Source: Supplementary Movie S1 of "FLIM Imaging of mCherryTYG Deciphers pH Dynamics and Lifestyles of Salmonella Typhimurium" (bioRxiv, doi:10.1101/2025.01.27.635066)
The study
The authors use mCherryTYG (mCherry M66T), a genetically encoded pH sensor read by fluorescence lifetime imaging (FLIM), to measure the pH of Salmonella Typhimurium in culture, in host cells and animals, and in biofilms.

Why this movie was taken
It is part of the biofilm experiments. Bacteria carrying pFPV::mcherryTYG were grown for 2 days at 30°C in salt-free LB in a glass-bottom chamber. Brightness is sensor intensity; colour codes lifetime, which lengthens as pH rises (calibrated from pH 5.5 to 8.5). No colour key is printed in the frames shown, so which colour means longer lifetime is not certain. Single panel, 256 × 256 pixels. The paper calls it a 3D projection movie; the 19 frames probably step through depth rather than time (the related figure uses 0.5 µm z-steps), but the file has no caption and the direction (bottom first or top first) is not confirmed. No clock or scale bar is visible.

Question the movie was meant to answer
How are fluorescence lifetime, and so bacterial pH, distributed through the depth of the biofilm and among cells at the same level?

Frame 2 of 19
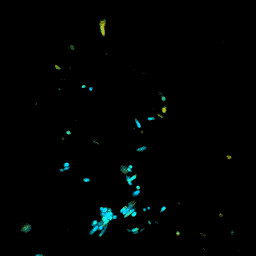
The system is a two-day *Salmonella* Typhimurium biofilm, in which each rod carries mCherryTYG in its cytoplasm, so lifetime reports the pH inside the cell rather than that of the surrounding fluid. In other work, salt-free medium at about 30°C favours curli and cellulose, the unlabelled matrix that holds cells together. Enterobacteria normally keep their cytoplasm near neutral by pumping and buffering protons, but *Salmonella* lets it fall in acid surroundings. Oxygen depletion and fermentation acids inside a biofilm could therefore set cells apart, and stepping through depth tests whether pH follows depth, crowding or the individual cell.

At this level, probably near one face of the biofilm, the community is sparse: single rods and pairs surround a few small clusters. In one cluster the rods lie side by side, as daughters held together after division might; round profiles are probably rods standing on end. Most clustered cells share one lifetime class, with modest variation between neighbours, while several isolated cells fall into a clearly different class. Cytoplasmic pH therefore probably already differs among cells at one level, though which group is more acidic cannot be assigned. The dimmest cells yield few photons, so their mixed lifetimes are weak evidence.

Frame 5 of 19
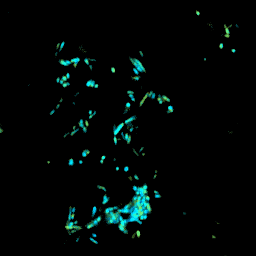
The biofilm probably becomes denser with distance from its sparse face: two neighbouring clusters prove to be parts of one microcolony, joined by bridges of packed rods around small cell-free gaps. If these are depth steps, the joining is architecture rather than growth. Matrix and daughters that stayed attached after division probably hold the cells together, while the unlabelled gaps may contain matrix, fluid or non-fluorescent cells. Loose rods and short groups also become more numerous outside the microcolony.

The strongly different lifetime class has largely dropped out, leaving the majority class mixed with intermediate cells. These intermediates sit beside majority cells both inside the microcolony and among the scattered rods, with no clear rim-to-core gradient. Many solitary cells match the packed ones, which weakens the idea that crowding alone sets cytoplasmic pH. Individual differences in metabolism or proton pumping could produce such a mosaic, though overlapping cells may blend lifetimes within the mass.

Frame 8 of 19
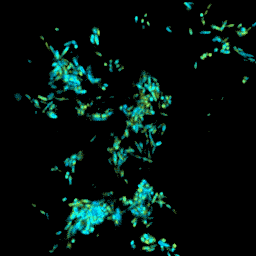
The biofilm is built from several microcolonies that are widest at different levels, so no single level samples them all equally. If these are depth steps, the earlier microcolony narrows and its bridges thin to loose strands, while the separate rods beside it merge into a larger mass. The main addition is two new groups farther away: a compact upper microcolony and a long central clump, now the largest connected group. Beyond them an open cluster of rods points in many directions, probably held by unlabelled matrix.

Spatial order appears for the first time. In the larger lower mass nearly all well-lit signal at the centre is the majority lifetime class, while about a third is intermediate along one edge, and the compact upper microcolony is also mostly majority. The open outlying cluster is the most mixed, about two fifths intermediate. Packed interiors may share oxygen supply and fermentation products, but overlapping rods could also average out differences. Intermediate cells are becoming commoner overall, from about one well-lit cell body in eight three levels ago to about one in five, and well-lit solitary rods have shifted slightly too. A few cells of the strongly different class appeared on the way, so that class is concentrated at the sparse face but not confined to it.

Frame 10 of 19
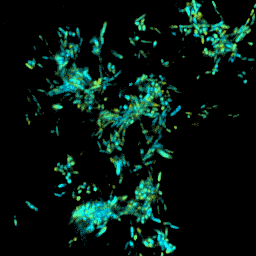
The biofilm's microcolonies are probably linked into an open network at this level: the central mass, once an upright clump with loose strands, extends through a curved bridge of packed rods toward its neighbour, and the two lower masses share a denser bridge. Rods in the central bridge lie roughly parallel, as division and crowding could leave them, with matrix probably holding them together. The scattered outlying cells also gather into a branching cluster. Wide cell-free spaces remain; in other biofilms such gaps let fluid bring in oxygen and carry off acids.

That openness may help explain why lifetime still follows no simple core-to-rim order. Intermediate cells are mixed with majority cells along the bridges and in the outlying cluster. The lower mass, which earlier hinted at a uniform centre, now has a shifted patch filling one end, so the difference runs from side to side. Its smeared cell outlines suggest overlap, so the patch may be a local pH neighbourhood or a blend of several cells.

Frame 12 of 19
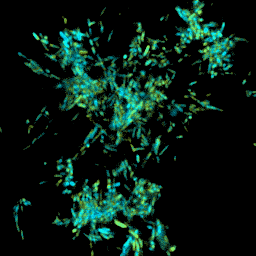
The biofilm is more continuous at this level: the two upper microcolonies, separate except for loose cells two steps earlier, now meet through a lattice of thin strands, and the lower pair fuse into one broad mass. Files of rods end to end run outward, including one toward a small neighbouring cluster; daughters that stayed attached after division probably form them. Open pockets remain, so fluid may still reach many interior cells.

Intermediate and majority cells are intermixed from the packed masses to the loose rods, with only a slight lean of the majority class toward packed interiors. The shifted end of the lower mass was still visible one level earlier, but its contrast has now roughly halved as the middle becomes more mixed, so it looks like a local pocket rather than a lasting side-to-side gradient. One solitary rod beside the central mass kept its own lifetime over two levels, displaced from the majority in the opposite direction to the intermediate cells, then faded to a dim blur. That fits depth steps passing through a cell, and suggests cytoplasmic pH can depart from the majority in both directions.

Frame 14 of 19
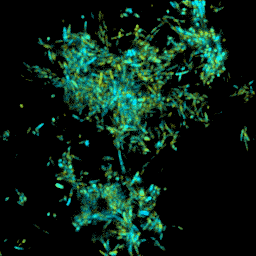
The upper part of the biofilm is closest to a continuous mat at this level: rods lying at many angles fill most of the pocket between its two masses, leaving a narrow slit, and thin strands reach the neighbouring microcolony. The lower mass does the opposite, opening around a cell-free cavity where cells were packed two steps earlier. If these are depth steps, each space is closed on at least one side, which could slow the exchange of oxygen and acids there compared with an open channel.

Lifetime does not become uniform in the mat. A few well-resolved rods near the filled pocket are clearly shifted while touching majority cells, and one can be followed over three levels, so neighbours sharing much the same fluid probably hold different cytoplasmic pH. The pattern across the upper mass is one-sided rather than centre to edge: about three fifths of well-lit signal is intermediate on the flank facing the neighbouring microcolony, against under two fifths both in the middle and on the far flank. The whole level has also moved: nearly two fifths of well-lit cell bodies are now intermediate or more shifted, up from about a quarter two steps ago. Blending in the hazy middle cannot easily explain a change that also appears in the lower mass and in the neighbouring microcolony.

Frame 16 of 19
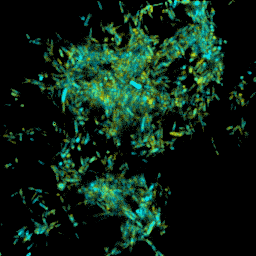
The upper biofilm now reaches the neighbouring microcolony through a broad band of packed rods, and looser cells curve around the gap between them. If these are depth steps, strands at one level are bridges at the next, so matrix probably joins the community in three dimensions. The lower mass goes the other way: the arm beneath its cavity thins and disappears, opening that space to the side, so fluid may reach the cavity laterally.

Intermediate cells now fill patches in the middle of the upper mass, which has caught up with the flank facing the neighbouring microcolony. Close to half of the well-lit cell bodies at this level are intermediate or more shifted, up from under two fifths two steps ago. One very bright majority rod stands out within this mixture, while a solitary rod below the mat is strongly shifted. The bright rod probably carries more sensor, perhaps from higher plasmid copy number; its brightness alone is a poor guide to pH. Position within a level therefore still predicts cytoplasmic pH poorly, but the level itself increasingly matters. The hazy interior may blend cells, though it cannot produce the strong shift of the isolated rod.

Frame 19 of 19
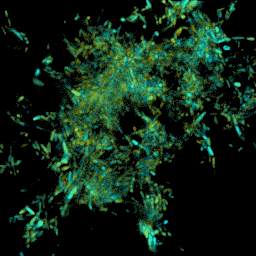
The biofilm now reads as one connected community: loose rods that filled the gap between the upper and lower masses become a lattice and then a broad sheet of packed cells. If these are depth steps, microcolonies that look separate at one level are lobes of a single body at another, probably held by matrix. A rounded void has opened where the upper mass still held cells three levels earlier; it began as a recess facing the lower mass, and rods then closed beneath it. Its contents and its extent beyond this level are unknown. The series ends while the biofilm is still dense, so any opposite sparse face is not shown.

A little over half of the well-lit cell bodies are now intermediate or more shifted. The interior of the sheet has become more shifted than its edge, most strongly along one side of the upper mass, reversing the slight lean seen at middle levels; the brightest rods stay nearest the majority lifetime. The very bright rod fades within two levels, as a depth step through one cell would predict. Cytoplasmic pH therefore looks like a cell-by-cell mosaic laid over a steady drift from level to level. The drift also shows in isolated rods, so overlap and crowding do not account for all of it, although bleaching during the series or background light at depth could contribute.

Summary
*Salmonella* builds this two-day biofilm from microcolonies joined by packed rods, probably held together by unlabelled matrix. Cytoplasmic mCherryTYG reports each cell's internal pH, which depends on proton pumping, buffering, metabolism and surrounding acidity. The 19 frames have no clock and probably step through depth, so the changes describe architecture rather than growth.

At frame 2 the community is single rods and small clusters. By frame 8 there are several distinct microcolonies, and at frames 10–12 bridges and strands link them. At frame 14 the upper masses form a near-continuous mat, while the lower one opens around a cavity. By frame 19 upper and lower masses are one sheet pierced by a rounded void.

Lifetime drifts steadily through the series. A strongly shifted class makes up about a fifth of well-lit isolated cells at frames 1–2 and is then rare. From frame 3 the share of well-lit cell bodies that are intermediate or more shifted climbs from about 4% to 19% at frame 8, 38% at frame 14 and 53% at frame 19.

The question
Both kinds of variation are present. Within a level, touching rods can differ clearly (frame 14), and isolated rods differ from clustered ones (frame 2), so cytoplasmic pH is probably a cell-by-cell mosaic. Core-to-rim order is weak and changes sign: interiors lean toward the majority lifetime at several levels between frames 7 and 13, but the interior is the more shifted part at frame 19.

Across levels there is a gradient in one direction. It holds in isolated rods, in the brightest cells and at similar crowding, so overlap and low photon counts alone are unlikely to produce it; bleaching or background light at depth remain possible. The authors' text on this movie reports lifetime rising from bottom to top, from acidic to neutral pH. The drift fits such a gradient, but without a key or known direction the frames cannot show which end is which. If the series starts at the glass, the shifted cells are the less acidic ones; if it starts at the fluid face, they are the more acidic ones.

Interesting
1. Strongly shifted cells are mostly solitary and concentrated at the sparse face (frames 1–2), and they lie on the same side of the majority as the later drift. They may be de-energised or dying cells whose pH drifts toward that of the medium, although dim ones could be autofluorescence. Confidence is low to moderate. Test with a viability or membrane-potential dye, sensor-free controls and ionophore pH clamping.

2. Touching rods differ in lifetime (frame 14), so shared fluid alone probably does not set their pH. In other work, *Salmonella* biofilm cultures split into CsgD-on aggregates and CsgD-off single cells [PMC13289073], and pH might follow that split. The difference is moderately sure; the link is a guess. Test with a *csgD* reporter alongside FLIM, plus *csgD* mutants.

3. The interior of the sheet is more shifted than its edge only at the last levels, where a rounded void also opens in it (frame 19). In *Pseudomonas* microcolonies the fluid around the cells is more acidic in the core than at the surface [PMC8211749], and a denser *Salmonella* sheet might trap acid in the same way, but which way the pH moves here is unknown. The void could be a fluid channel, a matrix-filled space or a patch of cells that lost the plasmid. Test with a printed lifetime key, matrix stains, tracer beads, a pH-insensitive sensor control and a repeat scan in the opposite direction.

